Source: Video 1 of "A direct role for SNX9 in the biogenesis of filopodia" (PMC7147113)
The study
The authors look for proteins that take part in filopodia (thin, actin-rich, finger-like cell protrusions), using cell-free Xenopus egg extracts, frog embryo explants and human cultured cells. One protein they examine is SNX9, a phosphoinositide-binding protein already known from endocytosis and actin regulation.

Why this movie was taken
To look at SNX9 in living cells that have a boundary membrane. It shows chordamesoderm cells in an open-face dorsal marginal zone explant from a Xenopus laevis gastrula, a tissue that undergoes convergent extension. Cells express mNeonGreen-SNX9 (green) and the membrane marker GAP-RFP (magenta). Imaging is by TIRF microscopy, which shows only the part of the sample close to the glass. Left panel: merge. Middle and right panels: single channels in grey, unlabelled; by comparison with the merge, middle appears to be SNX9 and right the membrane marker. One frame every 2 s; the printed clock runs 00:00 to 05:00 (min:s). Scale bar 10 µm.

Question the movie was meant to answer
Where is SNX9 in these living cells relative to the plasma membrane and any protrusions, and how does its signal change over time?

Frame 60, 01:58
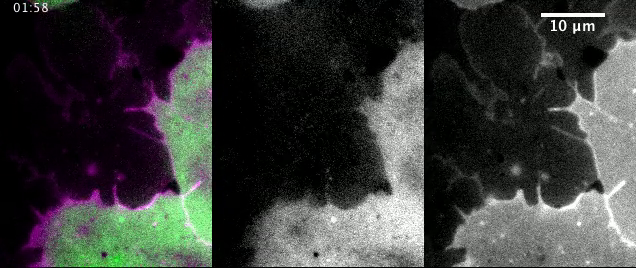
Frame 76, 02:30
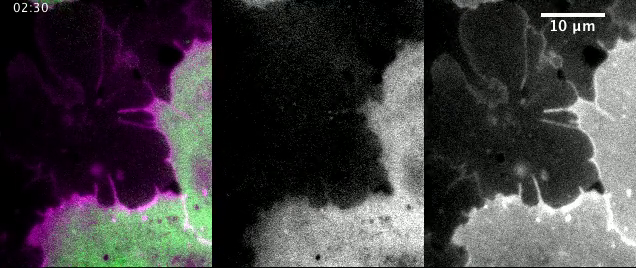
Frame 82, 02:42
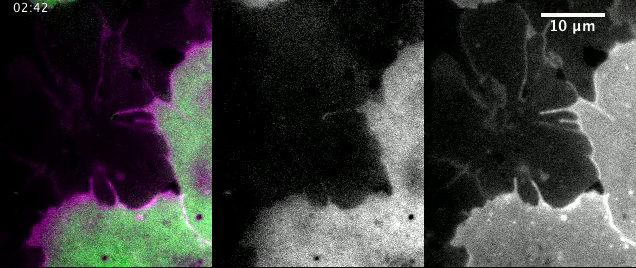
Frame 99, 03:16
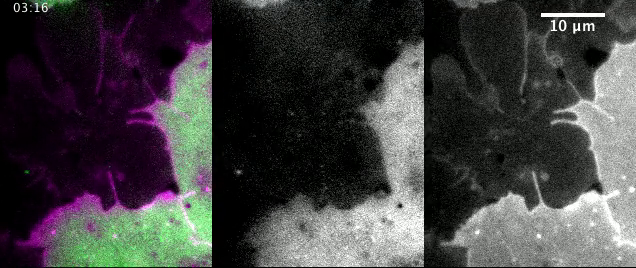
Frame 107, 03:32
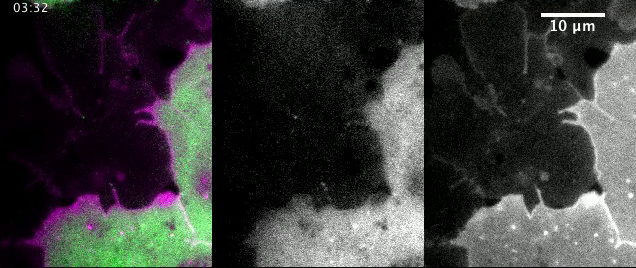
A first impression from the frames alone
SNX9 changes from a near-continuous shaft line to one compact tip focus, then fades before the projection retracts. Frames: SNX9 lines the outer shaft during growth (02:36-02:42), breaks into patches by 02:48, is one tip focus at 02:54, fades through 03:08, and is lost at 03:10 as the GAP-RFP end starts back. The lower cell's spike repeats the line-to-focus change at 04:46-05:00. Inference: shaft SNX9 may flow or be carried to the tip, or unbind from the shaft while a separate tip site holds it. The two populations could bind different things, such as a curved shaft membrane and a phosphoinositide-rich tip.

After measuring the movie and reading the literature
SNX9 line becomes tip dot, seen once
In one growing protrusion of a frog-embryo cell, the protein SNX9 changed once from a short line at the tip to a single dot that faded before retraction, but it was not drained from the stalk, and in two other well-resolved retractions of this projection the dot stayed near the old tip position while the membrane signal pulled back.

The claim needs five tests. Three could not be run on this video: simultaneous fast imaging, photoactivation, and an actin or second membrane marker. Of those run, two went against the finding: SNX9 is not conserved as it condenses, and fading before retraction occurs in only 1 of 5 retractions of the projection.

What is seen, in one event. As the upper projection grows, SNX9 forms a short hooked line at its end, breaks into two or three patches, becomes one dot, and fades by 03:08-03:10. Spot size rises from 8 to 38 px and falls to 13 by frame 89; 594 empty boxes never exceed 4. The second projection does not clearly repeat this, since its dot is already there at 04:46.

The line was placed wrongly. Its peak sits at the visible GAP-RFP end and its edge reaches about 0.5-1.2 um past it, where GAP is near background. Local registration is within 0.65 px on each axis. The shaft itself holds a weak signal that drops only about 15% while the dot forms, and the summed tip signal rises, then falls about 65%. Carriage from shaft to tip is therefore unsupported, and there is no specific shaft pool that needs a second binding site. Growth-linked recruitment followed by loss is my preferred reading for this one event (about 60%). Blur, and SNX9 in the dim neighbour where free spots appear in 49 of 151 frames, remain open.

Checking every upper retraction changed the ending. Only the reported one shows SNX9 mostly gone first. In the other four SNX9 is still present: once it withdraws with the end, twice it clearly stays near the old tip position while GAP retreats 6-14 px, and once weakly so. The lower projection ends with its dot about 1 um ahead. Channel lag could explain single fast frames but not the frames after the end slows. Whether membrane is left, or the neighbour takes it up, is untested, and these cases were picked after seeing the data.

The paper states that SNX9 is at tips of some filopodia, and Fig. 4A, with colours swapped, prints a streak, a dot, two dots and loss without comment. TOCA-1 in frog neurons is the nearest comparable protein; filopodial tip vesicles are known in macrophages. The finding is largely ordinary tip accumulation, with one small open lead.

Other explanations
1. Shaft SNX9 flows or is carried to the tip. For: the order line then dot. Against: line lies at and past the tip, shaft nearly constant, sum falls 65%. About 5%.
2. Two separate binding sites, shaft and tip. For: tip changes without the shaft. Against: shaft signal is weak and unspecific (may be cytosol or bleed-through). About 5%.
3. SNX9 in the dim neighbour cell or its protrusion. For: unattached spots of >=8 px in 49 of 151 frames; 1% of empty boxes exceed the dot threshold of 22, maximum 71; at f95-97 the brightest spot ahead is on a neighbour structure; stationary dots would fit uptake by the neighbour; at f77-81 the arc seems to join two projection ends. Against: hook and dot track the end through f80-94. About 15%.
4. Tilt out of the TIRF field. Against: GAP shaft steady at 88-98. For: no depth data. About 7%.
5. Channel lag, blur and compression. For: one camera, probably sequential channels; during fast retraction (3-6 px/frame) lag can create forward offsets at f21, f47, f49. Against: GAP end moves about 1 px per frame at f81-87, and the dot is still ahead at f50 after slowing. About 8%.
Bleaching excluded: body SNX9 rises 160 to 180.

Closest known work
Nearest: PMC7147113 (source, opened). Same protein, tissue and a similar streak-to-dot in Fig. 4A; differs in not describing it, the shaft level, or what happens at retraction.
PMC11006392 (opened, passages): TOCA-1 puncta at tips and shafts of Xenopus neuron filopodia; tip signal correlates with protrusion in a subset (35 of 88). Same: growth-linked tip BAR protein. Differs: protein and cell; dot left ahead of the membrane end not seen in passages read.
PMC11527427 (opened, passages): Myo10 accumulates during extension but not retraction. Differs: a motor.
PMC10585809 (opened, passages): macrophage filopodia release tip vesicles, apparently on retraction. Same: tip material coming away. Differs: no SNX9.
PMC8786313 (abstract only): SNX9 forms membrane tubules.
Left as new: only the within-movie measurement that the shaft is not drained, and the unproven SNX9 dots staying ahead of retreating ends.

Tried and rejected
Shaft-to-tip transport. Panel misalignment: exact 212 and 424 px. Local colour shift: under 0.65 px on each axis tested. Bleaching. Fading before retraction as a rule: rejected, 1 of 5. Lower projection as a repeat of line-to-dot: rejected, dot already present at f144. My first wording that the bright line lies wholly beyond the membrane end: withdrawn, its peak is at the end. Not usable: dark holes as fiducials; first automatic lower-spike peak before f140; path tracing after f99; box sums after f92, which include a neighbour structure.

